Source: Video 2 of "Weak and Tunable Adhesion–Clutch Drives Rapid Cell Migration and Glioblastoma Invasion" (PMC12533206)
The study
The authors ask how cells exert force on their surroundings in order to migrate, and how outside chemical cues affect this. They use mouse bone marrow-derived dendritic cells, matured with LPS, and human glioblastoma cells.

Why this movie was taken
It is part of the 3D migration assay with the chemokine CCL19 mixed in evenly (bath application, no gradient). All cells are wild type, embedded in collagen gel plus 10% Matrigel. Top row: 20 ng/mL CCL19; bottom row: 200 ng/mL CCL19. Left column: phase contrast (labelled bright field). Right column: Hoechst, which stains nuclei (grey-white) so cells can be followed accurately; the green line appears to be the tracked path of one nucleus per row. Widefield microscope, 20x objective. The methods give one image per minute for 180 min for this assay, with imaging starting about one hour after CCL19 was added; the exact span shown in the movie is not confirmed. No clock or scale bar is printed.

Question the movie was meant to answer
How do dendritic cells move in a 3D gel at each of the two CCL19 concentrations, and does their movement differ?

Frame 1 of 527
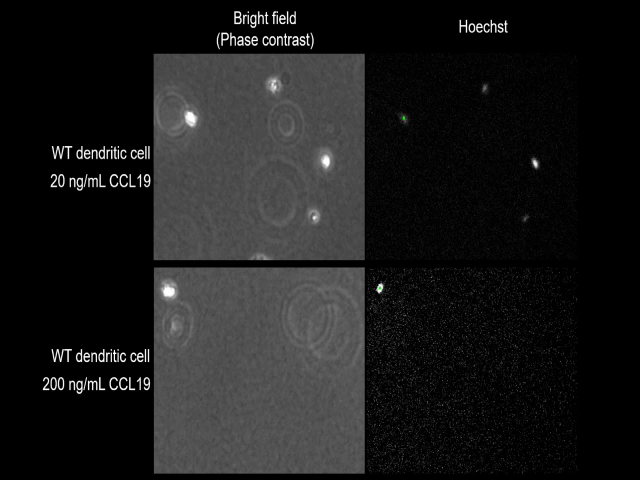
These are LPS-matured dendritic cells, which in the body crawl through tissue into lymphatics and on to lymph nodes, guided by the chemokines CCL19 and CCL21 acting on the receptor CCR7. In other 3D work, such cells move in an amoeboid way: actin polymerization pushes the front forward, myosin II contraction squeezes the rear, and the nucleus, the bulkiest and stiffest part, must pass through the gel pores with little need for strong adhesion. Here the collagen-Matrigel gel supplies the confinement. Because CCL19 is mixed in evenly, it can stimulate movement but initially gives no direction, although dendritic cells can deplete CCL19 by internalizing it with CCR7. The tenfold higher dose could drive motility harder, or blunt it through receptor desensitization; the movie compares these outcomes.

The cells have probably had about an hour of CCL19 already. Those in focus are compact and bright in phase contrast, with no long protrusions resolved, and the Hoechst-stained nuclei are small, some slightly elongated. Four cells lie within the 20 ng/mL field but only one in focus at 200 ng/mL; the ringed shapes are probably cells at other depths. Each track is still a point, so a single frame cannot distinguish resting cells from migrating ones.

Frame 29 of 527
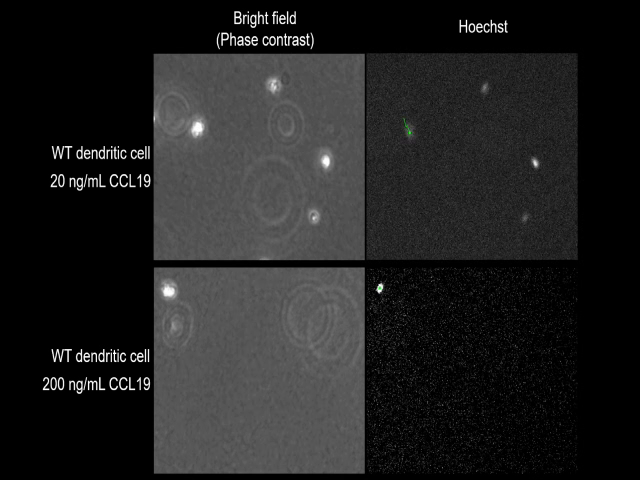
At 20 ng/mL CCL19, the tracked dendritic cell has begun to crawl: its nucleus and bright cell body have moved together by nearly one cell diameter along a slightly kinked path. Its three whole in-focus neighbours stay in place, so this is active migration rather than gel drift. A further cell cut by the field edge has slipped almost out of view, so the tracked cell is not the only motile one. The cell remains compact and no long leading protrusion is resolved, which fits amoeboid crawling, with actin pushing the front and myosin II probably pulling the rear and nucleus through the pores, though neither is labelled here. The three still neighbours are bathed in the same CCL19, so the dose alone does not set cells in motion together; polarity or local pore size probably differs.

The 200 ng/mL cell shows no displacement, but both rows were identical through frame 27, probably a held opening image, so this is not yet evidence of a dose effect. The raised Hoechst background at 20 ng/mL is a display or exposure change, not dye leaving nuclei.

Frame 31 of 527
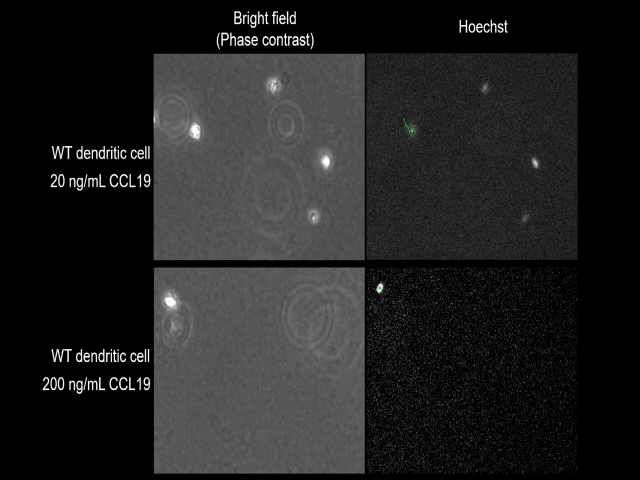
The dendritic cell at 200 ng/mL CCL19 has now started to crawl: in phase contrast its body shifts by somewhat less than one cell diameter toward the out-of-focus cell beside it. That neighbour stays put, so this is active migration rather than gel drift, and the higher dose does not lock the cell in place. The body looks slightly longer and tilted, probably as actin extends the front and myosin II draws in the rear. Its nucleus appears left behind, almost outside the cell, which is implausible; the Hoechst panel probably has not yet advanced to the same time point.

At 20 ng/mL, the tracked nucleus makes a small sideways turn while the cell body shifts in a different direction, but the two channels update at different moments, so this is not evidence of nuclear repositioning. The turn in the track fits a search without a gradient. The other three in-focus cells remain stationary. One step per cell is too little to compare doses.

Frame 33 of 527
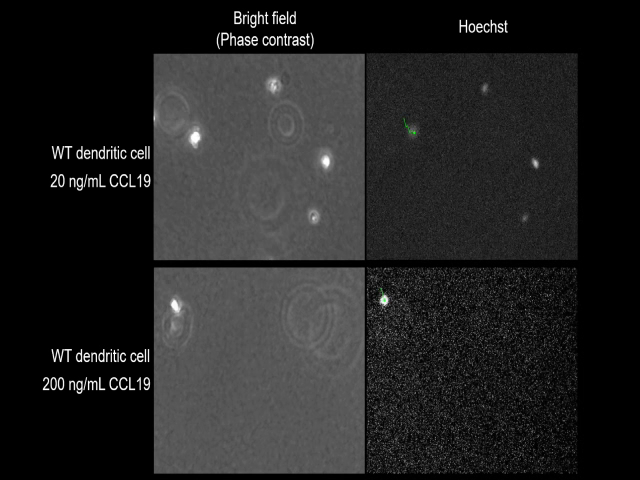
Both tracked dendritic cells keep crawling. At 200 ng/mL CCL19, the nucleus has now made a real step of about one nuclear length, reaching roughly where the cell body was in the previous frame. This supports the earlier reading that the Hoechst channel lags and the nucleus was not left behind. The body has moved on again, veering sideways past the stationary out-of-focus cell, and it looks narrower and tilted along its path, as if squeezing through a gap in the collagen.

At 20 ng/mL, the cell body advances by about half its diameter, with a faint lobe on the side it is heading toward. This is probably an actin-driven front, while its nucleus creeps only slightly. The three in-focus neighbours remain in place, but the ring pattern of a deeper or shallower cell shifts and shrinks, suggesting movement toward the focal plane. So more cells may be motile than the in-focus ones show. Both doses permit migration; their speeds cannot yet be compared.

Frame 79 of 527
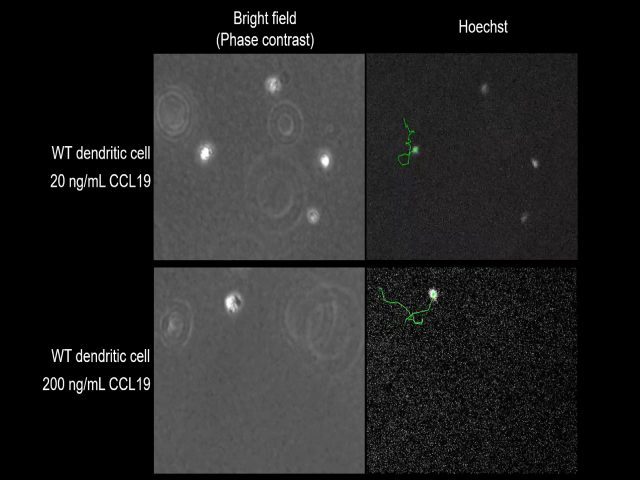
Both tracked dendritic cells now alternate runs with pauses and turns, as expected for a search in evenly mixed CCL19, which gives CCR7 no direction to follow. In a flow chamber, bone marrow-derived dendritic cells switched from a CCL19 gradient to uniform CCL19 lost their heading within seconds (PMC9395945). At 200 ng/mL, the cell crawls away from its stationary out-of-focus neighbour, dwells and reverses, then runs off on a new heading, ending about three cell diameters from where it was. During the dwell its body changes from elongated to lobed to ringed while the nucleus blurs, then both sharpen. It probably moved in depth while probing for a passable pore, so the flat track underestimates its path.

At 20 ng/mL, the cell advances in short kinked steps, loops and turns back, so much of its path is cancelled, leaving it only about one diameter away. Actin fronts probably collapse and re-form elsewhere, though pore geometry could also force the turns. Its three in-focus neighbours still do not migrate. The high-dose cell is more displaced so far, but one cell per dose cannot establish a concentration effect. The faint rings at 20 ng/mL keep fluctuating, which weakens my earlier reading of a steady approach to focus.

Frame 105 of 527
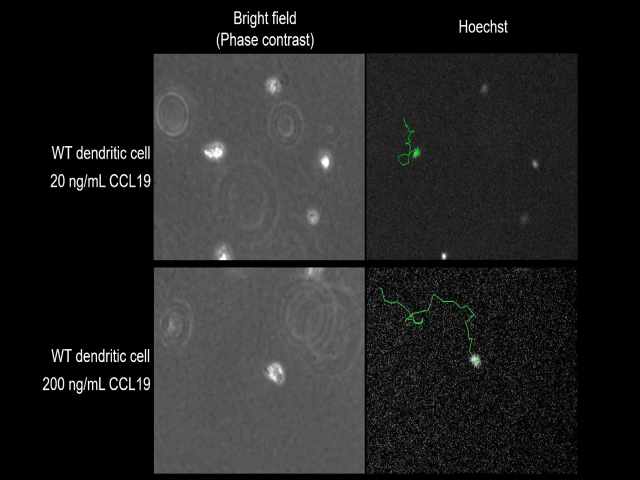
The dendritic cell at 200 ng/mL CCL19 is now in a persistent run: it crawls without an obvious pause, turns once by roughly a right angle, and ends about four cell diameters away. Its body stays oval and changes outline from step to step, consistent with one dominant actin front being kept up while the rear retracts. The sharp turn probably reflects a new front or a blocked pore, since no imposed gradient steers it. Another bright cell reaches the edge of this field during the run, so the tracked cell is not the only motile one at the high dose.

At 20 ng/mL, the tracked cell is active but not travelling. It stretches into two lobes, rounds up, then extends along another axis, while its nucleus jitters within about one nuclear width. Protrusions are probably competing, or the nucleus is held up by tight pores.

That dose still permits migration: another cell enters at the field edge, bringing a bright nucleus, and a large out-of-focus cell drifts steadily sideways past stationary neighbours. My earlier focus on fluctuating rings missed such movement. The contrast between tracked cells is growing, but it could still be individual variation.

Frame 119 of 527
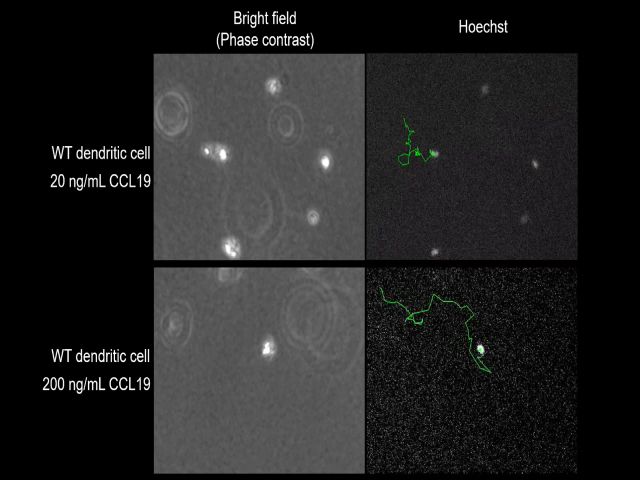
The high-dose dendritic cell's persistent run has ended in a reversal: its nucleus goes slightly farther, then doubles back close to its own path by about a cell diameter. The body contracts into a compact, bright form around the turn, then lengthens again as it returns. The old front probably collapsed and actin built a new one opposite. A blocked pore could have triggered this, and the just-used channel may offer an easier way back.

At 20 ng/mL, the tracked cell frees itself from its stall, its nucleus advancing about one cell diameter with the main body. A small bright piece stays fixed behind it with no visible Hoechst signal, so it is probably a snagged rear or a shed fragment.

A neighbour crawls farther in from the field edge, alternately stretching and rounding, and another cell appears at the 200 ng/mL edge. Both doses thus support motile cells, and the reversal weakens the contrast I drew between tracked cells.

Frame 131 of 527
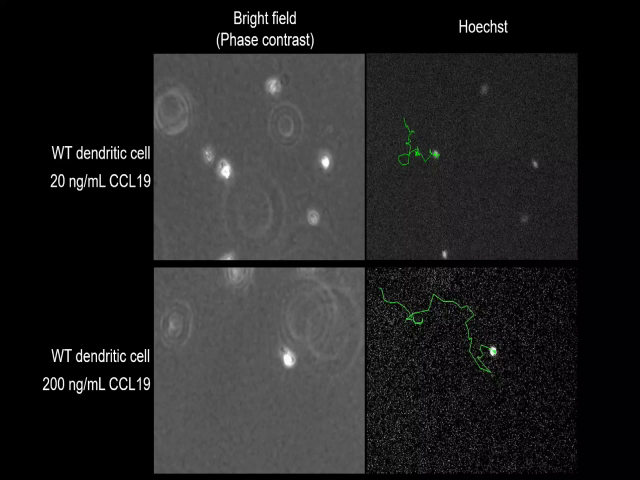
The high-dose dendritic cell abandons its reversal and takes a new heading. Its nucleus turns sideways off the back-track, and the body ends a little over one cell diameter away. It spreads into lobes, narrows to a wedge, lingers as an oval, then steps forward as a compact cell. This probably reflects competing actin fronts resolving into one before the rear contracts. Leaving so soon weakens my idea that the just-used channel eased its return. Its nucleus briefly lengthens at the turn, possibly squeezed by a pore, though movement between images could look similar.

At 20 ng/mL, the tracked cell remodels near its last position, then moves off by about one diameter, opening a clear gap from the small piece, which now looks dimmer and ringed. This favours a shed fragment or separate debris over a still-attached rear. The nucleus hardly advances, probably because Hoechst lags.

The neighbour that crawled in now stretches and retreats out of the field, so reversals occur at both doses.

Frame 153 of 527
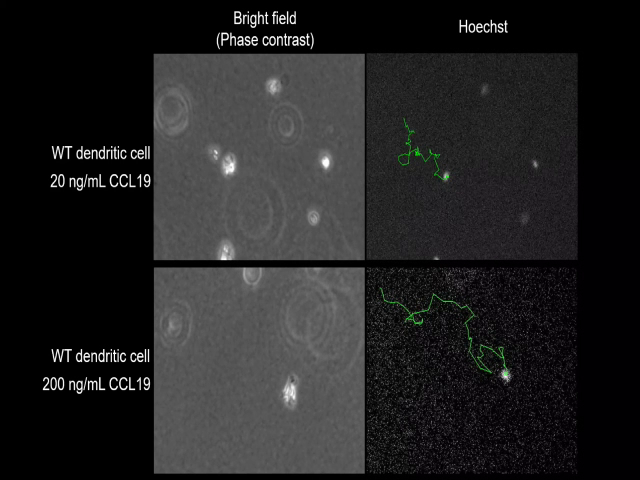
The high-dose dendritic cell resolves another pause into a new run. It first lingers, shifting slightly back while its outline changes, then turns and crawls faster toward the end, finishing nearly two cell diameters away. Its body stretches along the new path, and its nucleus follows in the same direction. One actin front probably won out once a passable route opened. The out-of-focus cell at the field edge also travels about a diameter, so motility at this dose is not confined to the tracked cell.

At 20 ng/mL, the tracked cell curves out and doubles back, so its body gains little net distance. Its nucleus travels more than one diameter, retracing the body's earlier advance, as expected from the Hoechst lag. The small piece creeps after the cell and the gap narrows, which weakens my inert-debris reading: a thin tether, gel pulled by the cell, or a motile fragment could explain this. The edge neighbour re-enters after its retreat, while the other three in-focus cells stay put.

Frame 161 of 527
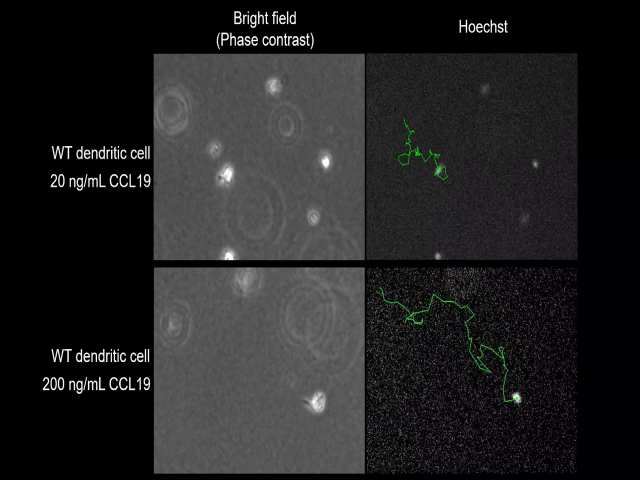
The high-dose dendritic cell keeps up its run and shows its polarity most clearly so far. A bright, bulky front body advances while a thin, dim tail trails along the path just used. As the cell turns by nearly a right angle, the tail thins to a short dark stub behind the body, but its ringed far end stays in the gel as a faint, separate speck. The body ends about one and a half diameters away. The tail resembles a uropod, the contractile rear known in other amoeboid leukocytes, and supports actin pushing the front while myosin II probably draws in the rear. The speck is probably a snagged tail tip that was shed, or one still tethered by a strand too fine to see. The nucleus makes the same turn. The neighbour at this field's edge moves inward and blurs, so it is probably also changing depth.

At 20 ng/mL, the tracked cell backs away by about half a diameter, and its nucleus closes a small loop. The small piece moves slightly the opposite way and rounds into a ring. Its earlier creep may have been gel pulled by the cell and now relaxing, which makes steady following by a motile fragment less likely. The edge neighbour is retreating again.

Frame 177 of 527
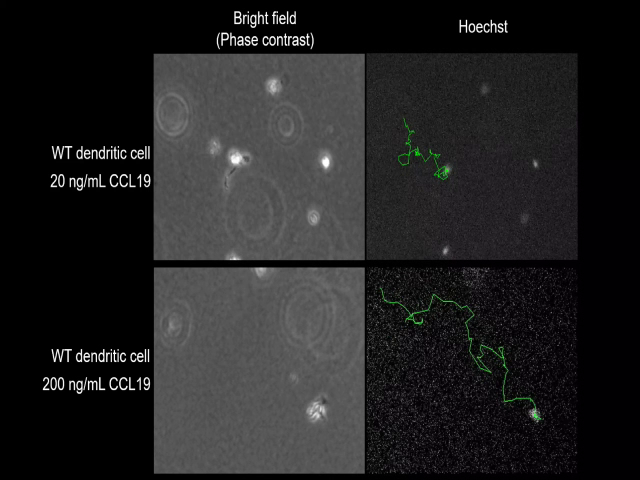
The low-dose dendritic cell now polarizes clearly. It first lengthens, then the body moves off by just over one diameter while a thin tail, longer than the body, stays along the ground it left; a dark lobe then forms on a new side. The tail is probably a slowly retracting rear or a snagged membrane strand, and the lobe a new actin front. A distinct front and tail is therefore not special to 200 ng/mL. Its nucleus still loops within a small area, partly from Hoechst lag. The small piece does not travel with the cell, weakening the tether idea.

At 200 ng/mL, the tail is quickly withdrawn and the cell advances by about a diameter. It then stops and backs up, becoming ruffled and multi-lobed, and its nucleus traces the same small reversal. The front has probably split into competing protrusions.

At both doses, the edge neighbour comes inward, turns and mostly leaves the field, so reversing is common to both and not a dose signature.

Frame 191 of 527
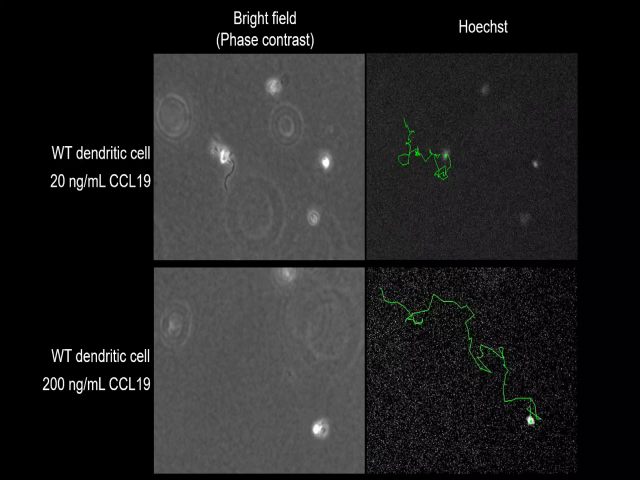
At 20 ng/mL, the tracked dendritic cell reverses onto the small piece it left earlier. It rounds up, puts out a dark lobe on the side facing the piece, then shifts by nearly a diameter until the two touch or overlap. Its tail thins to a dark thread whose far tip stays put, favouring a strand snagged in the gel over an actively withdrawn rear. The contact could be chance, reuse of an open channel or overlap at different depths; nothing shows uptake. The nucleus leaves its loop toward the body's earlier position, as the Hoechst lag predicts.

At 200 ng/mL, competing protrusions give way to a compact body that lengthens and advances about one diameter, probably behind one dominant actin front. Its nucleus backs up, then returns, sharpening as it likely nears the focal plane. The edge neighbour there moves sideways instead of leaving, while the low-dose one exits. Both tracked cells repolarize, but only the high-dose cell has built up large displacement.

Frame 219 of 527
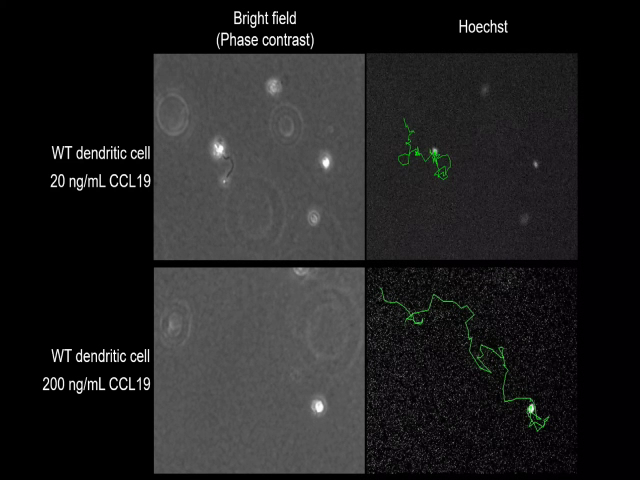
The high-dose dendritic cell makes another failed advance and a reversal. Its body first edges outward by less than a diameter while elongating, hesitates with a lobed outline, then swings back and crawls faster, ending just over one diameter away as a compact cell. Its nucleus traces the same out-and-back loop and ends level with the body, so the whole cell turned. One actin front probably collapsed and another took over, so 200 ng/mL CCL19 does not lock in a direction. The edge neighbour moves inward, then back out as it travels sideways, its blurred Hoechst signal brightening and fading with it.

At 20 ng/mL, the tracked cell draws back, then shifts onto the small piece until the two look like one bright body. The nucleus arrives there too, and only one is visible, supporting an anucleate piece. Uptake, fusion or overlap in depth remain possible. The dark thread persists in place, now with a bright bead near its far tip, perhaps membrane left snagged in the gel.

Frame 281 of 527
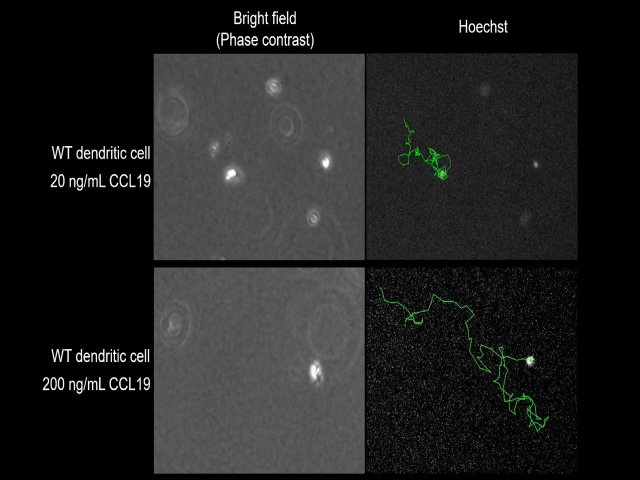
The high-dose dendritic cell retraces much of its route, then breaks onto a new heading. It first ruffles and shifts about as a compact body, then crawls back about three cell diameters, its nucleus running close beside its earlier track. Near the end it spreads into several lobes, then moves quickly sideways by nearly two diameters. Competing actin fronts probably resolved into one. Return so close to old ground partly revives my idea that a used channel is easier to re-enter, and it lowers the net displacement. Its edge neighbour has left.

At 20 ng/mL, the dark thread thickens, lets go at its far tip and is drawn in against the tracked cell; only after it has gone does the body crawl to near where that tip lay. This weakens my reading of abandoned membrane and favours a still-attached process that the cell retracts. A dim piece and a fainter speck are left behind without visible nuclei, so uptake or stable fusion of the piece looks unlikely. A narrow process from another cell briefly pokes in at the field edge and withdraws. The three in-focus neighbours remain still.

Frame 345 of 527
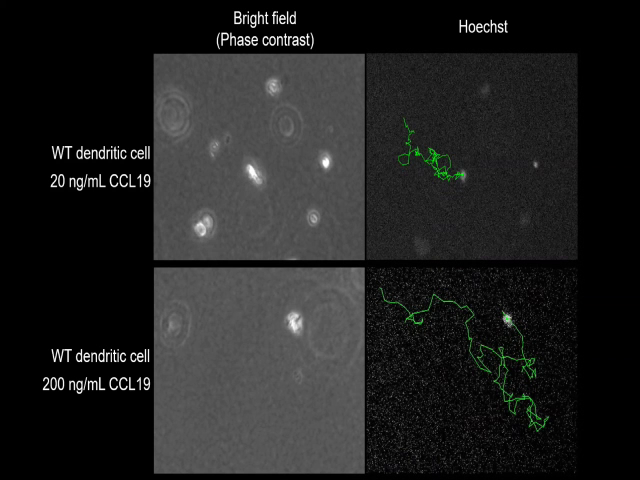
The high-dose dendritic cell has gone from local probing to another run. At first it hardly travels: it extends a lobe, draws it in and shifts slightly back while its nucleus makes a small loop. It then crawls away about three diameters on a new heading, with small beads and later a short dark tail behind it, probably a retracting rear opposite one dominant actin front. The nucleus follows, then dims and broadens, perhaps by leaving focus. The faint piece left in the gel was already beside the cell, so this run did not clearly shed it.

At 20 ng/mL, the tracked cell advances slowly over new ground by about one diameter, repeatedly changing lobes before stretching. Another cell crawls in from the edge, turns ringed, then two-lobed; its single blurred Hoechst signal favours one cell, without excluding two overlapping.

The high-dose heading brings that cell closer to its origin while the low-dose cell moves farther out, narrowing their net-displacement gap despite the longer high-dose path.

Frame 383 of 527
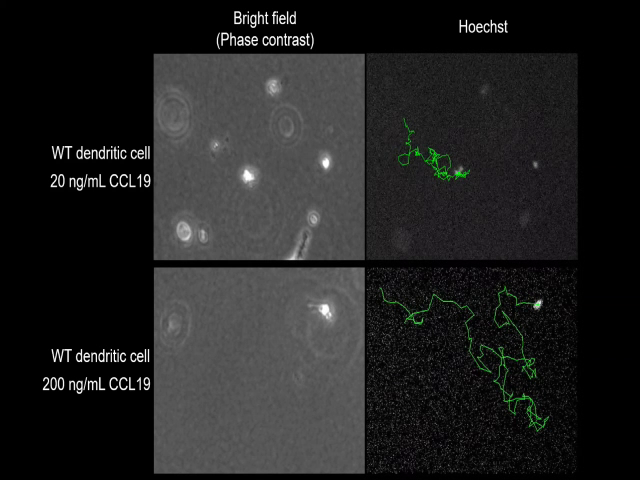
The high-dose dendritic cell repolarizes and runs again. It first edges back with its nucleus, then crawls ahead as a compact body, turns sharply and heads sideways, ending nearly two diameters away. A thin forked tail now trails opposite the bright front, probably strands of a retracting rear. This heading leads away from its origin, reversing the recent narrowing of the net-displacement gap.

At 20 ng/mL, the tracked cell stalls: it rounds, lengthens and re-forms lobes while its nucleus steps out and returns, as if actin fronts compete without one winning. Motility continues around it. The two-lobed neighbour pulls apart into a larger body that moves off and a smaller one left behind. The only resolved Hoechst blur accompanies the larger body, so shedding is likelier than division, though a dim second nucleus cannot be excluded. Another cell pushes in from the edge as a long process, over one diameter, with no resolved nucleus; its nucleus probably trails outside the field.

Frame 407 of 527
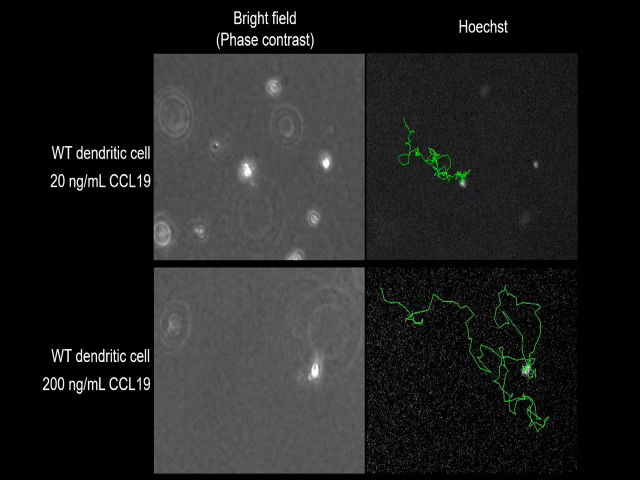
The high-dose dendritic cell turns its pause into another persistent run. It first withdraws the forked tail into a lobed, compact body, confirming that those strands were still attached, then crawls about three diameters before slowing. It stays elongated, with a dim tail trailing, probably a contractile rear behind one dominant actin front. The curving new route brings it back to ground it probed earlier, beside the faint piece in the gel. Revisiting a site by a new path fits undirected search and does not require channel reuse; despite the long run, displacement from its origin barely changes.

At 20 ng/mL, the tracked cell still remodels in place: it stretches, briefly carries a small ringed lobe, then rounds and shifts back slightly, its nucleus following the earlier excursion. The larger edge body returns to the smaller one, then departs; the smaller keeps a short process facing it, suggesting a stretched tether or its own motility. The long process at the other edge has largely retracted, so that entry failed.

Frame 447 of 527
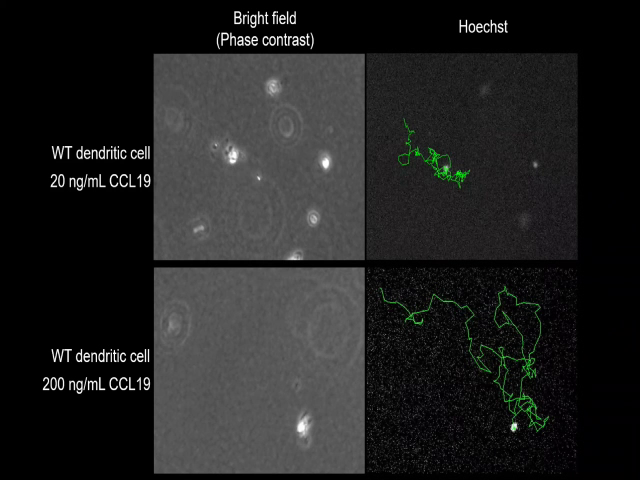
The high-dose dendritic cell extends its run, travelling more than two diameters back to ground it searched earlier. It makes a brief sideways detour there, then continues more slowly beyond its old track. Its lobed outline becomes compact, then elongated, probably as one actin front regains dominance, and its nucleus sharpens and follows.

At 20 ng/mL, the tracked cell ends its stall by reversing. It first edges the other way, then crawls back more than a diameter toward the dim piece it left earlier, its dark lobes almost reaching it. Another small bright piece without visible Hoechst stays behind, perhaps a shed or snagged rear. The nucleus makes the same out-and-back excursion, slightly behind the body. This return widens the net-displacement gap, but still between single cells.

The larger edge body leaves, yet the smaller keeps stretching and shortening nearby, favouring its own contractility over a passive tether. A ringed cell fades, probably by moving in depth.

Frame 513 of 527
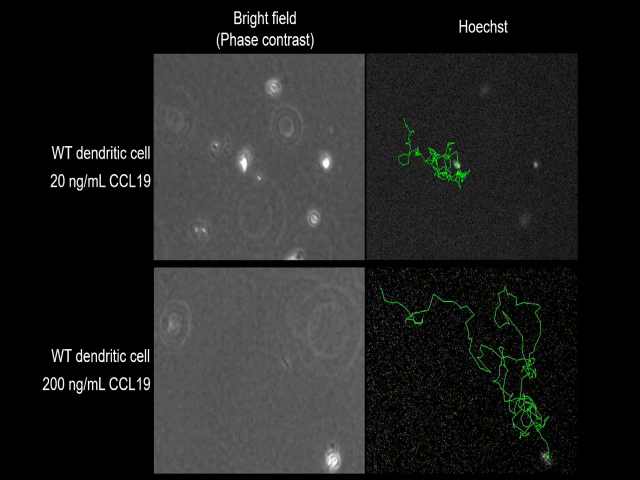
The high-dose dendritic cell breaks out of its local search. It first edges forward, spreads and doubles back, then stretches and runs onto new ground at the field edge, ending about two cell diameters from its previous position. This suggests one actin front regained dominance in an open route. The nucleus closes a loop before the run, then dims and blurs as the body turns ringed, so the cell is probably changing depth.

At 20 ng/mL, the tracked cell goes out, draws back, then shifts about a diameter toward the small bright piece as a narrow body, its nucleus ending level with it. Dim specks remain behind. Neither cell comes to rest biologically: the low-dose phase image stops changing at frame 489 and the high-dose one at 498, each during movement, so the stillness after that is a held closing image.

The high-dose cell is now several times farther from its origin, but this is still one cell per dose. The faint piece that its tail left in the gel lengthens into a thin streak and shifts by over a diameter while the cell is elsewhere, which weakens my inert-fragment reading: it may be motile, be carried by relaxing gel, or belong to a cell at another depth.

